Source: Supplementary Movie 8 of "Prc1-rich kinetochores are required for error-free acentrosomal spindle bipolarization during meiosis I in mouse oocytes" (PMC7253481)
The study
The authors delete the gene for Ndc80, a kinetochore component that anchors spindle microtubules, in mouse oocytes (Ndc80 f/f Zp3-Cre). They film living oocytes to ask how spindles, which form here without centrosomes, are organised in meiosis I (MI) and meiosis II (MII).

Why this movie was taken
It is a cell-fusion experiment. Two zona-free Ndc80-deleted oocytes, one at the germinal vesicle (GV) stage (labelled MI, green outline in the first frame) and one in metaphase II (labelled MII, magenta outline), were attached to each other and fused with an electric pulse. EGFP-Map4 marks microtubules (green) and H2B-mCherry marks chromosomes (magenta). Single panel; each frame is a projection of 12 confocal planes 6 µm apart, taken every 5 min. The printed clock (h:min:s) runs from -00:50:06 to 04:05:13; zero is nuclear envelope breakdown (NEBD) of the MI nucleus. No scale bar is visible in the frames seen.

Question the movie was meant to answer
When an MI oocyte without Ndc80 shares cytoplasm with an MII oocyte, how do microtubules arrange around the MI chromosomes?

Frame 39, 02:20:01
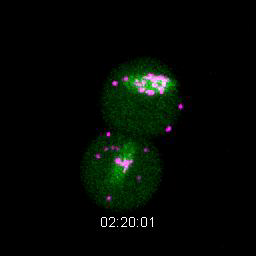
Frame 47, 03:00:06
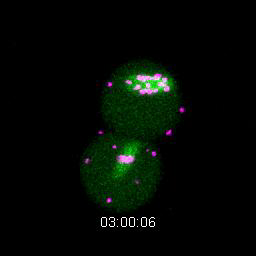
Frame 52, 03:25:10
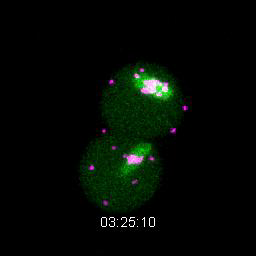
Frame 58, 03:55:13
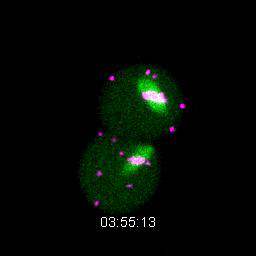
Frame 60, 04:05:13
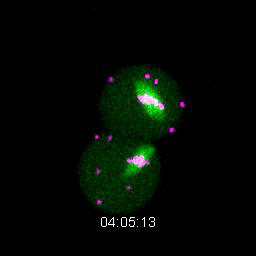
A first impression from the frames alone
Stray MI chromosomes drift coherently away from the contact-facing spindle pole, in a fountain-like pattern. Seen: as the MI spindle tilts its brighter half toward one shoulder of the neck, the chromosomes beside the cleft move along the edge away from that pole. The side chromosome opposite the pole leaves the edge and moves down and inward (03:10-03:55), and the basal one slides along the cortex toward the same far region. A deeper one also drifts that way. These tracks seem to converge opposite the leading pole. Established: in mouse MII oocytes, cortical actin near the spindle drives cytoplasmic streaming away along the cortex. Inference: an MII-type streaming pattern may have started in the MI half, making the strays passive flow markers and not simply 'stranded'.

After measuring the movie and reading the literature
Stray chromosomes drift; no fountain flow shown
In one mouse egg cell fused to an older one, chromosomes lost from the spindle move in the last hour and jostle slightly together, but only three of six travel clearly away from the spindle, so a fountain-like flow is not shown.

The tests that would settle this, cytoplasmic velocimetry with an actin probe and Arp2/3 inhibition, cannot be run on this movie. The directional test that could be run did not support the claim: a fountain model leaves 65% of squared displacement unexplained, p=0.16, although it fits every synthetic fountain.

In this fusion of two Ndc80-deleted oocytes, MI chromosomes that never joined the spindle lie scattered in the lower half. From frame 47 the spindle tilts and its upper pole reaches the cell edge in projection. Three of six tracked strays in this one pair then move clearly away from that pole: the basal one slides 9 px along the edge, a deeper one 6.5 px, and the right one 7 px, though this last meets the metaphase plate, so capture explains it as well.

The other three do not fit. The cleft chromosome, central to the claim, ends 2 px from its start. The left one moves mainly inward, with 8 of its 15 px in a single interval. One stray beside the spindle, not mentioned in the finding, travels 14 px into the cleft, the opposite way. Nor did outward movement begin with the spindle's arrival; the left, basal and right strays were already moving outward from about frame 34.

One measurement favours common motion. Frame-to-frame steps are correlated above chance: 11 of 15 pairs are positive, mean cosine 0.14, p about 0.005-0.01. The correlation remains when net drift is removed and is not shared by spots in the MII half, so stage drift is unlikely. Synthetic steady fountains give about zero in this measure, so it points to small shared shifts of the MI contents rather than to a fountain; their cause is untested. An out-of-plane turn can reproduce three tracks, but with as many parameters as data. Backflow from the moving spindle is equally open. Mixed causes remain my best inference (about 0.65); a weak flow is not excluded.

The source paper marks chromosomes that fell off the spindle in unfused oocytes (Fig. 1a) and scores only spindle shape in fused ones (Fig. 6a). Reviewer figure 5 shows other fused pairs only to 2 h. No flow is described in what I read. The nearest opened paper measured ~1 nm/s MII streaming; the slow strays here are of that order if a pixel is about 0.85 um (assumed). Arp2/3-driven flow is also cited for late MI migration, so a real flow would not have to be MII-type. No other movie opened shows fused oocytes, so repetition is untestable.

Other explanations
1. MII-type Arp2/3 fountain streaming, about 0.12. For: spindle tip at the edge in projection by frame 53; 3 of 6 tracks point away; basal speed about 2-3 nm/s (assuming about 0.85 um/px) is of the order of the ~1 nm/s reported for mouse MII; strays share steps. Against: 65% unexplained; one goes the opposite way, one barely moves, the left one moves mainly inward; outward movement predates the spindle's arrival. With six markers a weak flow is not excluded.
2. Turning or rocking of MI contents in 3D, about 0.35 as a contributor. For: MI-half-only shared steps; an out-of-plane turn fits left, basal and deep strays to 0.37 px, but with as many parameters as data, so only permissive. Against: in-plane turning fails (rms 5.53 px, no motion 6.45); adding right and then cleft strays raises the 3D misfit to 1.9 and 3.4 px.
3. Backflow from spindle migration, about 0.3 as a contributor. For: timing matches the plate's 11 px shift while basal and deep strays move left. Against: same directional inconsistency.
4. Stage drift or outline error, about 0.05. Subtracted centre shift is about 2 px; shared steps persist in raw coordinates and after outline subtraction.

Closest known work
Nearest opened: PMC4966953 (passages), Niwayama 2016, with T. S. Kitajima as co-author. Mouse MII oocytes stream along the cortex away from the actin cap and through the centre towards it, ~1 nm/s. Same: proposed geometry and order of speed. Differs: unfused MII oocytes, dense PIV, no chromosomes as markers. Left as new if the flow were real: its onset in an MI half sharing MII cytoplasm; this is not shown.
PMC6168559 and PMC13336390 (opened, passages) cite Yi 2011 and Yi 2013: Arp2/3-driven flow in MII and in late MI spindle migration, so a real flow need not be MII-type.
PMC3523671 (Yi 2011) and PMC3587830 (Yi 2013): not in the open collection.
PMC3179692 (opened, keyword search): no match for streaming or flow.
PMC7253481 (source): chromosomes that fell off the spindle.

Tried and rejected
My first reading, that strays move almost independently, was wrong: step correlations are above chance. They do not discriminate a fountain (synthetic mean about 0), so they are no longer used as evidence against one. Translation (5.69 px) and in-plane turning (5.53 px) barely beat no motion (6.45); 3D turning fits three tracks only permissively. Fountain with free axis: 65% unexplained. Automatic linking lost the left stray at frames 56-57 and mixed two inner ones; relinked by hand. A rotation control on MII-half strays was inconclusive (two tracks -39 and -45 degrees, one lost, one still; the second may have linked to the spindle).

